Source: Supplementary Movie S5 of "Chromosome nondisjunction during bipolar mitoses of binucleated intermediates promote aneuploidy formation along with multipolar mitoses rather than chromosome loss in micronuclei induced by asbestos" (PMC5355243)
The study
The authors film human bronchial epithelial (HBEC) and mesothelial (MeT5A) cells for days with or without asbestos, then fix them and count chromosomes 8 and 12 by FISH in the same cells, to trace how cells with abnormal chromosome numbers arise.

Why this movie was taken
It follows one binucleated HBEC cell and its progeny as an example for the lineage analysis. The cells are immortalised HBEC expressing H2B-GFP (green, chromatin), overlaid on a grey DIC image. They were presumably in 2 µg/cm² chrysotile asbestos, added just before filming and not washed out; the caption does not state this. Single panel, ×20 objective. HBEC were imaged every 10 min for 48 h; this file is a cropped excerpt with no visible clock or scale bar in the frames supplied. FISH signals are not part of the live imaging.

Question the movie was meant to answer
How does a binucleated cell go through mitosis, and how is its chromatin shared among its progeny?

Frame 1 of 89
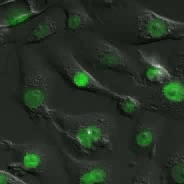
These immortalised bronchial epithelial cells carry H2B-GFP in their nucleosomes, so the label follows chromatin from decondensed interphase nuclei through condensed mitotic chromosomes and into the daughters, while DIC shows cell shape. A normal cell replicates its DNA and centrosomes once, builds a bipolar spindle and divides by cytokinesis. A binucleated cell, usually the product of failed cytokinesis or cell fusion, typically holds twice the chromosomes and centrosomes. Once both nuclear envelopes break down, its chromosomes can mix on one spindle: clustered centrosomes would give two tetraploid daughters, whereas a multipolar spindle could scatter chromosomes unequally. Long chrysotile fibres, presumably present here, are known to block cytokinesis in other cultures.

Nearly all the cells are now in interphase: they are spread or elongated on the substrate, and their nuclei have smooth outlines, several with dark holes that are probably nucleoli, where chromatin is sparse. H2B-GFP level differs widely between neighbours, probably reflecting uneven transgene expression more than DNA content. Two cells are candidate binucleates: one below the centre, whose chromatin forms abutting lobes (two nuclei or one lobulated nucleus), and one at the lower edge with two overlapping masses. The bright refractile speck over the first could be a fibre or a vesicle. No cell shows a clear metaphase plate or separating chromosomes yet.

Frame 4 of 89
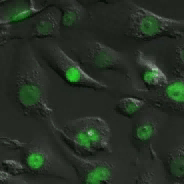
The binucleate candidate below the centre is pulling in its margin and becoming more compact, possibly the start of mitotic rounding. Its thin, spread edge has drawn into a steep, arched rim, and its H2B-GFP now sits in smaller, brighter lobes with a clearer cleft, which strengthens the case for two nuclei over one lobulated nucleus. In cells entering mitosis, loosened adhesions and cortical actomyosin tension round the cell while condensin compacts chromatin. No separate chromosomes are visible, so ordinary contraction of an interphase cell, squeezing its nuclei, remains possible. The bright speck stays over the nuclei, so it is probably on or in this cell.

Above it, two cells lose their thin connection: the elongated cell withdraws its tail and its small neighbour becomes lens-shaped. Their very different H2B-GFP levels argue against sisters severing a midbody bridge; they are more likely motile cells breaking contact. The file shows each acquired image two or three times, so both changes fall within one sampling interval, about 10 min if no image was left out.

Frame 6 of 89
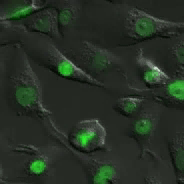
The binucleate candidate now appears to have entered mitosis, which favours mitotic rounding over the simple contraction I allowed for earlier. Its cytoplasm has drawn into a nearly round body with a steep edge, still angular on one side where it probably keeps some adhesions. The two H2B-GFP lobes have given way to one smaller, brighter, ragged mass with no cleft. Probably both nuclear envelopes have broken down, and microtubules are gathering the two condensed chromosome sets into one shared prometaphase array.

The chromatin has a roughly three-armed outline. Extra centrosomes can organise a tripolar spindle with a Y-shaped plate, but chromosomes still congressing toward two poles, or a tilted plate, could look the same; the spindle is unlabelled. Apoptotic condensation is less likely, since the cell neither blebs nor fragments its chromatin.

The candidate at the lower edge keeps its smooth, overlapping lobes and stays in interphase, so mitotic entry is specific to this cell.

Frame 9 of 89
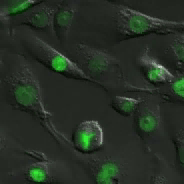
The binucleate candidate is now aligning its chromosomes, and their arrangement favours a tripolar spindle. Its H2B-GFP mass has sharpened from a ragged patch into a compact Y, with three arms meeting near the centre. With three active poles, chromosomes become bioriented between each pair of poles, building three plates that join in this shape. A binucleated cell could supply the extra poles through its doubled centrosomes. Because the three-armed form has persisted and tightened, brief disorder during congression is less likely, but a bent or tilted bipolar plate remains possible, and extra poles can still cluster before anaphase. No arm has split, so sister chromatids have not visibly separated.

The cell has also finished rounding: its remaining angular edge has drawn in to a steep, almost circular rim, probably through adhesion release and cortical tension, giving the spindle room.

The elongated neighbour moves its body away and trails a thin tail, consistent with migration.

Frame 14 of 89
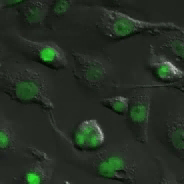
The binucleate candidate has now gone through tripolar anaphase, so the bipolar and pole-clustering alternatives I kept open are no longer likely. Its Y-shaped plate was present in two consecutive acquired images, then gave way within one interval to three separate H2B-GFP masses, each lying in a sector between two former arms, where the three poles of such a spindle should sit. The spindle checkpoint probably held until kinetochores attached; APC/C and separase would then have released cohesin. From the rounded cell of frame 6 to this anaphase is three intervals, about 30 min, so the abnormal spindle caused no long arrest. Sister chromatids from each arm would go to its two flanking poles, so no pole need receive a complete or balanced chromosome set.

The masses are dimmer than the plate, but their combined H2B-GFP is about the same. Chromatin is therefore spread over a larger area, probably because the separating sets are no longer seen edge-on as in the plate; decondensation would be early at this stage. The rim bulges above one mass, but no complete furrow is visible, so three, two or one daughter cells remain possible.

The elongated neighbour has retracted its trailing tail, supporting migration.

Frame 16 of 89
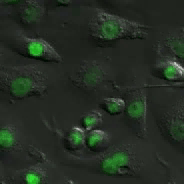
The binucleate candidate has carried its tripolar anaphase through to three-way cleavage: furrows have cut between all three chromatin masses, leaving three rounded cell bodies, each with one H2B-GFP mass. Midzone microtubules between each pair of poles probably activated RhoA at the cortex, driving actomyosin rings inward along three planes. This makes a one- or two-cell outcome less likely, but the bodies still touch near their common centre. Thin bridges may persist there, so abscission is unproven and a furrow could still regress.

The chromatin has been shared unequally. The upper daughter holds about 28% of the combined H2B-GFP, the lower-left 34% and the lower-right 38%, while their sum stays within several per cent of the parent plate. Because all three drew on one nucleosome pool, these proportions should roughly follow chromatin content, although they cannot identify or count chromosomes. No chromatin bridge or stray mass is visible. If chrysotile is present, it did not stop these furrows ingressing.

Cleavage is completed within one interval of anaphase, about 10 min. The cell to the left has also withdrawn most of its long tail, while the lower-edge candidate stays in interphase.

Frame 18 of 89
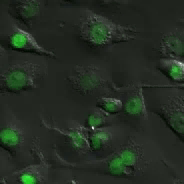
The three daughters are leaving mitosis: they are flattening back onto the substrate while their chromatin returns toward interphase. Falling CDK1 activity would let adhesions re-form, cortical tension relax, chromatin decondense and nuclear envelopes reassemble. The steep, rounded rims have given way to thin, spread edges, most clearly in the lower pair, and the H2B-GFP masses are dimmer and more diffuse, though flattening also spreads the signal.

The new nuclei are bent or notched, and the notches face broadly away from the daughters' common centre. That is the shape expected if chromatids from two plate arms travelled into each sector side by side and were enclosed as a V, open toward the pole. It supports delivery from two arms to every pole, but lobes of one nucleus and two nuclei cannot be distinguished here. A ridge still separates the lower pair, so their furrow has not visibly regressed. The bright speck at the common centre could be a midbody or the refractile particle seen earlier, so abscission remains unproven.

The lower-edge candidate now shows two round nuclei with a clear cleft, strengthening the case that it is binucleate and still in interphase.

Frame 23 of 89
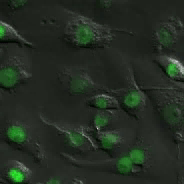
The three daughters are settling into early G1 as separate cells, with no sign that cleavage is being undone. The two lower nuclei have moved clearly apart, and the lower-left daughter's edge now stands away from its sister. As the cells re-form adhesions, their traction probably pulls them apart. The ridge between them proves to be the end of a thin, branched strand that runs over the lower-left daughter toward the place the retreating left-hand cell's tail had reached. It could be a retraction fibre, the daughter's own process or a long mineral fibre. The refractile speck stays near the narrow contact between the upper and lower-right daughters, which fits a midbody or an attached particle, so abscission between these two remains unproven.

Their nuclei are becoming smoother: the lower-left daughter's H2B-GFP is now a more even oval, the upper's notch is shallower, and the lower-right's two lobes have drawn closer. Chromatin decondensation and nuclear expansion could smooth out shapes left by anaphase, although nuclear rotation could hide a cleft. This weakens the case for separate nuclei in the lower-right daughter without excluding it.

The lower-edge binucleate cell keeps two smooth nuclei and remains in interphase, while the cell at upper left migrates away, nucleus ahead of its tapering tail.

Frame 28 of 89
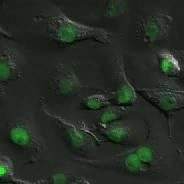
The three daughters are polarising and spreading as separate interphase cells, so the tripolar division still shows no reversal. The lower-right daughter has extended a broad, thin sheet away from its sisters, its curved outer edge now distinct; Rac-driven actin assembly probably pushes such a margin forward. The upper and lower-right nuclei have moved away from the lower-left one, and the refractile speck stays in the gap among the daughters while the upper nucleus pulls clear of it. That fits a midbody remnant or a particle, and a fine tether cannot be excluded.

The lower-right chromatin is now one mottled oval, further weakening the two-nuclei reading. The upper nucleus has become a wedge without a clear change in total H2B-GFP, so the shape probably reflects squeezing of its cell between neighbours and says nothing about chromosome content.

The large flat cell to the right draws in its lower margin, leaving a thin tail. The straight line along its upper side was there before the cell reached it and runs on to the edge of the field, so it is a separate structure. The cell's chromatin stays dim and uncondensed, favouring contraction or migration over mitotic entry. The lower-edge binucleate cell remains in interphase.

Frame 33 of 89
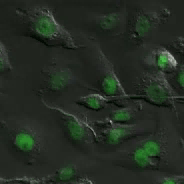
The three daughters remain separate in interphase, and their nuclei keep changing shape as the cells move. The upper daughter's wedge-shaped nucleus has relaxed into a smooth, elongated oval while moving away from the refractile speck, supporting my view that the wedge was mechanical deformation. The lower-right daughter has lost its clear curved margin and now shows streaky ridges beside a more angular nucleus, so it is probably retracting or repolarising its sheet. Thin strands still run beside the speck, so a tether cannot be excluded. No furrow regresses and no nuclei merge.

The large flat cell moves across the straight line: its nucleus now overlaps the line, which does not bend under it. An asbestos fibre or a taut cell process could stay straight in this way. The elongated cell next to it draws its body and nucleus away, leaving a thin tail at the line.

The lower-edge binucleate cell keeps its two smooth nuclei and remains in interphase.

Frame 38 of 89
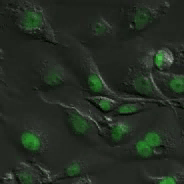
The three daughters stay in interphase and continue to separate, each keeping its own nucleus. The upper daughter migrates away from the refractile speck toward the lens-shaped neighbour and narrows into a spindle with a steep edge and an elongated nucleus, probably as actomyosin tension and its neighbours confine it. The speck stays behind near the lower-right daughter, making a short tether to the upper one less likely, though a fine strand or midbody remnant cannot be excluded. The lower-right daughter's nucleus looks notched again under granular cytoplasm, so its lobed shape remains unresolved.

The straight line now bends and runs smoothly into the elongated cell's margin, favouring a taut cell process over a rigid asbestos fibre, while the large flat cell's nucleus has moved off it.

At upper right, a refractile cell has become rounder, with its nucleus against one side. Its H2B-GFP has kept about the same area and brightness since the start of the movie, so chromosomes are not condensing. A poorly attached or stressed interphase cell fits better than mitotic rounding. The lower-edge binucleate cell remains in interphase.

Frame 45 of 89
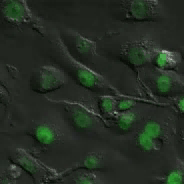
The daughters' separation has partly reversed. The lower-right daughter moves back toward the upper one, which shortens from its spindle shape, and its nucleus becomes a shorter oval. Together with the lens-shaped neighbour, which has broadened and blunted, they now crowd around the refractile speck. Three nuclei stay distinct here, so this looks like renewed contact between motile cells, not furrow regression or fusion. A tether drawing the sisters together cannot be excluded.

The large flat cell migrates away, first stretching a concave rear edge, then retracting it in one step and leaving thin, branching retraction fibres anchored near the taut process. Actomyosin contraction probably pulled the rear free.

The refractile cell at upper right has elongated while its H2B-GFP stays as diffuse as before, which supports a loosely attached or stressed interphase cell. A cell to the left pulls into a steep-edged body, but its chromatin stays diffuse. The binucleate cell's nuclei press closer together, still uncondensed.

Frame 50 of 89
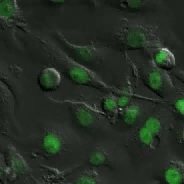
A second cell, the one to the left that was pulling in its margin, has now probably entered mitosis. It collapses in one step from a broad, angular body into a nearly perfect sphere with a steep rim and then holds that shape, as adhesion release and cortical tension would produce. Its H2B-GFP is a dim, patchy mass set to one side, with no plate yet, so early prometaphase fits best, but detachment under stress is possible. The refractile cell at upper right rounds again too, yet its nucleus keeps its size and brightness, so its rounding is not mitotic condensation.

The upper and lower-right daughters and their lens-shaped neighbour stay clustered around the speck, so there is no sign of fusion. A dim chromatin lobe has appeared beyond the upper daughter's nucleus, where the taut process crosses. It could be part of that nucleus beginning to squeeze past the process, or another cell's nucleus coming into view. The lens-shaped neighbour's nucleus becomes round, probably as squeezing eases. The large flat cell migrates on, and its retraction fibres release from the taut process and shorten toward it. The binucleate cell's nuclei remain uncondensed.

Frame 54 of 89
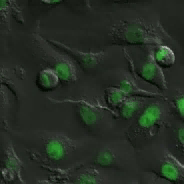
The rounded cell to the left has reached a metaphase-like state, so I now favour mitosis over stress detachment. Its patchy H2B-GFP has narrowed into a straight, sharper bar while the cell stays spherical, as expected when microtubules and kinesins align chromosomes at a spindle equator seen edge-on. A single bar suggests a bipolar spindle, in contrast to the earlier Y; no chromatids have separated.

The upper tripolar daughter most likely squeezes its nucleus past the taut process. The dim lobe brightens as the nucleus beside it shrinks, until one full-sized nucleus lies where the lobe was. Lobe and nucleus together keep the H2B-GFP of the earlier single nucleus, and the lens-shaped neighbour and lower-right daughter keep theirs, so a fourth nucleus, overlap or fusion is unlikely. Actomyosin pulling or pushing on the nucleus probably drives the passage. The refractile speck is no longer distinct in its old place.

The elongated cell loses its long tail in one step, and its body becomes blunt beside the mitotic cell, probably by rear release and actomyosin contraction. The binucleate cell's nuclei now overlap, with a brighter shared zone that favours superposition over fusion. The upper-right cell's nucleus stays uncondensed.

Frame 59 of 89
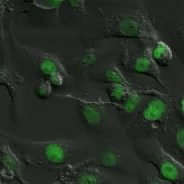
The rounded cell to the left has completed a bipolar anaphase and cleaved in two, confirming that its bar was a metaphase plate. Its single plate gives way to two chromatin masses at opposite ends of an elongating body, separated along an axis across the former bar. Kinetochore-fibre shortening and spindle elongation would drive this. A furrow then pinches the body into two small, rounded daughters, each with H2B-GFP. With two poles there is one cleavage plane, against three in the tripolar cell, so chromatid sharing should be more balanced, though chromosome counts cannot be read here. From the first rounded image to cleavage takes five intervals, about 50 min, against four for the tripolar cell, so extra poles did not visibly prolong mitosis. The daughters still nearly touch, so abscission is unproven.

In the crowded cluster, the upper daughter's nucleus elongates and pulls away, while the lens-shaped neighbour and lower-right daughter keep distinct nuclei, which further weakens fusion. The binucleate cell keeps its overlapping, uncondensed nuclei. The upper-right round cell's nucleus also stays uncondensed, unlike the mitotic cell's, so it is better read as a poorly spread interphase cell than as an arrested mitosis.

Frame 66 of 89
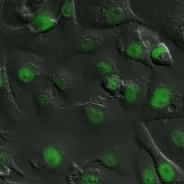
The two daughters of the bipolar division are leaving mitosis and becoming separate interphase cells. Their small, steep-edged bodies flatten in one step, then hold thin margins with a widening gap between them. Falling CDK1 activity would let adhesions re-form and chromatin decondense. Their nuclei are similarly small, and their H2B-GFP totals are within about 10% when the two first separate clearly. That fits balanced sharing and contrasts with the tripolar daughters, though it cannot count chromosomes. The furrow has not regressed, but a fine bridge could still be missed.

In the crowded cluster, all three nuclei stay distinct, which further weakens fusion. The lens-shaped neighbour, now in the middle, draws up under a steep, granular edge while its nucleus keeps its size; contraction or stress is more likely than mitotic entry, since no plate forms. The long process on the cluster's right disappears, probably by retraction.

The binucleate cell, now beside the cluster with its refractile ring, shows a more continuous, uncondensed mass. Its total H2B-GFP is steady, so closer overlap of its nuclei explains this better than any chromatin change. The upper-right refractile cell grows a pointed edge around an undivided, uncondensed nucleus.

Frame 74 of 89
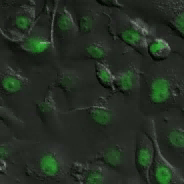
The lens-shaped neighbour in the middle of the cluster is relaxing without dividing, so contraction or transient stress now fits better than mitotic entry. Its compact, granular body first lengthens and then becomes a smoother spindle around an uncondensed oval nucleus, probably as it regains traction. The upper tripolar daughter migrates clear, while its lower-right sister keeps a narrow junction with the lens-shaped neighbour. This remaining contact is thus between non-sister cells and is unlikely to be a bridge left by the tripolar cleavage. All three nuclei remain separate, so the cluster was probably motile crowding rather than fusion.

The binucleate cell beside them again shows two stacked lobes with a waist, supporting my view that the smoother mass was closer overlap; a single lobulated nucleus is not excluded. No plate forms.

The two bipolar daughters drift further apart with thin, spread bodies and dim interphase nuclei. This supports completed cytokinesis, though a fine bridge could be missed.

The upper-right cell withdraws its point and rounds again, its nucleus still undivided and no more condensed than at the start. Rounding and re-extension without chromatin condensation favour weak attachment or stress over mitotic arrest.

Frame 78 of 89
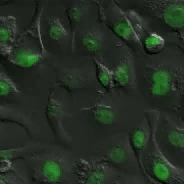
The surviving cells are mostly remodelling their adhesions, with no new mitosis. The lens-shaped neighbour and the lower-right tripolar daughter draw together again while the upper daughter migrates on. Their nuclei approach but stay distinct and uncondensed, which fits contractile pulling through their narrow junction rather than fusion.

The binucleate cell's chromatin develops a sharper waist, strengthening the case for two closely apposed nuclei, though one deeply lobulated nucleus could look the same. It remains in interphase.

The lower of the bipolar daughters lengthens into a curved spindle with a steeper edge, while its sister stays thin and separate. Toward the lower right, a long process broadens into a fan-shaped tip, probably by actin-driven spreading, as the neighbouring cell moves away and trails a tail.

The upper-right cell becomes a tighter sphere, more clearly separated from its neighbour, but its nucleus keeps its area and brightness and forms no plate. Reduced adhesion or stress explains this better than mitosis, and no fragmentation shows death.

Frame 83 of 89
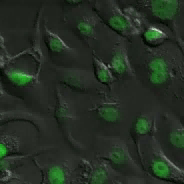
The surviving cells keep moving and pulling on one another, and none visibly enters anaphase. The bright cell at upper left shifts away from its neighbours while fine strands stay attached, framing a rounded clear area. Its nucleus flattens into a half-moon against that area, with a sharper, straighter upper edge. Tension along a curved cell margin probably presses on it, although a large vacuole could indent it in the same way. Its chromatin shows no plate, so the deformation looks mechanical rather than mitotic.

The binucleate cell now holds two nearly round, uncondensed lobes with a deeper waist, which further favours two apposed nuclei over one lobulated nucleus. The lower-right tripolar daughter and the lens-shaped neighbour keep separate nuclei and their narrow junction, again without fusion.

The fan-shaped process at lower right collapses to a thin tip, so its spreading was not stabilised, probably because its adhesions failed. The upper-right cell again draws out a point around its uncondensed nucleus; such reversible shape changes show it is still attached and fit a poorly spread interphase cell.

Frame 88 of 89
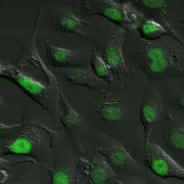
The bright cell at upper left is migrating or stretching diagonally, and its half-moon nucleus has become a tilted, elongated oval along the cell's new, straighter margin. One strand framing the clear area largely disappears in the last step, opening that area on one side. This makes it a gap between cell margins, not the vacuole I had allowed for, and supports mechanical shaping of the nucleus.

At lower left, another bright cell moves into view behind a broad, thin, curved sheet. Its nucleus and granular cytoplasm advance further than the sheet's edge, as when actomyosin hauls the body forward after protrusion. At lower right, a cell moves away from its neighbour, its spread rear narrowing to a single thin tail.

The binucleate cell's lobes overlap again, and no visible cell enters anaphase. The three tripolar daughters can still be told apart about 5 h after cleavage: the upper has migrated off, the lower-left lies alone, and the lower-right touches the lens-shaped neighbour. Each has one interphase nucleus, and their H2B-GFP shares, about 24, 35 and 42%, remain close to those at cleavage. The inequality is therefore lasting, but only FISH could show which chromosomes each received.

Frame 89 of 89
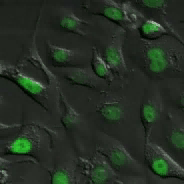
The last frame repeats the previous acquired image, so the absence of change here says nothing about how still the cells are. As they stand, none is rounding up, aligning chromosomes or dividing. The lower-right tripolar daughter and its lens-shaped neighbour have separate nuclei on either side of their narrow junction. The binucleate cell keeps its waist and uncondensed, overlapping lobes, so two apposed nuclei and one lobulated nucleus still cannot be told apart. The upper-right cell ends as a pointed, attached body with one undivided nucleus, as a poorly spread or stressed interphase cell would.

The movie therefore ends with the tripolar division unreversed: three separately nucleated daughters survive, with unequal H2B-GFP. Other chrysotile-treated cultures have shown regression 4 to 16 h into cytokinesis (PMC4891019), so about 5 h of follow-up covers only the start of that risk. The movie shows three-way partitioning of chromatin, but neither the daughters' chromosome numbers nor their long-term survival.

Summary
Chromatin shared on a mitotic spindle goes to as many daughters as there are active poles, provided cytokinesis completes. H2B-GFP showed two versions here. The probable binucleate cell rounded and pooled its two chromatin lobes by frame 6, held a Y-shaped plate by frame 9, separated three masses by frame 14 and cleaved three ways by frame 16. The daughters flattened and decondensed from frame 18, crowded with a lens-shaped neighbour around frames 45-59, and could still be told apart, unfused, at frame 88. A neighbour with a single nucleus rounded by frame 50, formed one plate by 54 and cleaved in two by 59. The 89 frames hold only 37 distinct images, each shown two or three times. At 10 min per image the excerpt spans about 6 h, rounding to cleavage took about 40 min in the tripolar cell and 50 min in the bipolar one, and the tripolar daughters were followed for about 5 h. The lower-edge binucleate cell, which keeps its refractile ring and its H2B-GFP total, is the later large bilobed cell. It was not seen to divide.

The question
Largely answered for chromatin mass. The binucleate cell most likely pooled both chromosome sets on one tripolar spindle, then divided its chromatin among three daughters in a single mitosis, which fits the authors' title for Movie S5, a binucleated cell producing aneuploidy from multipolar mitosis. Frames 1 and 4 support two nuclei, though a lobulated nucleus is not excluded; frames 6 and 9 show the shared, Y-shaped array; frame 14 shows three-way anaphase and frame 16 three-way cleavage. The sharing was unequal: the lower-right, lower-left and upper daughters held about 38, 34 and 28% of the H2B-GFP at cleavage, and 42, 35 and 24% five hours later, while the bipolar daughters were within about 10% of each other when first clearly separated. Poles and centrosomes are inferred, since the spindle is unlabelled. Chromosome numbers need FISH, complete abscission is unproven, and asbestos cannot be assigned a role without a control.

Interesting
First, two probable binucleate cells behaved differently: one divided by frame 16, while the other kept uncondensed lobes to frame 89. Different cell-cycle phases at the start are enough to explain this, because 6 h is only part of a cycle; in another immortalised epithelial line about nine in ten induced binucleate cells eventually entered mitosis even with p53 intact (PMC3208627). Arrest through the p53 response to extra centrosomes (PMC5287111) remains possible. FUCCI, p21 and longer tracking would test it.

Second, the tripolar daughters' nuclei were bent or notched at frame 18, with the notches facing broadly away from their common centre, and became smoother by frame 28. Chromosome groups from two plate arms may be enclosed as a V open toward each pole, then remodelled as the nucleus expands. Confidence is moderate, since focus and confinement also alter shape. Confocal lamin and H2B imaging would distinguish lobes from separate nuclei.

Third, the three daughters spread, moved and stayed separate without visible death, and one probably squeezed its nucleus past a taut cell process between frames 50 and 54, when a dim lobe brightened as its nucleus shrank with the total H2B-GFP conserved. A supernumerary-pole division may thus be tolerated at first. Five hours is short, since chrysotile-treated cells of other lines regressed 4 to 16 h into cytokinesis (PMC4891019). Longer tracking, a midbody or membrane marker and single-cell sequencing would test survival, bridges and chromosome content.

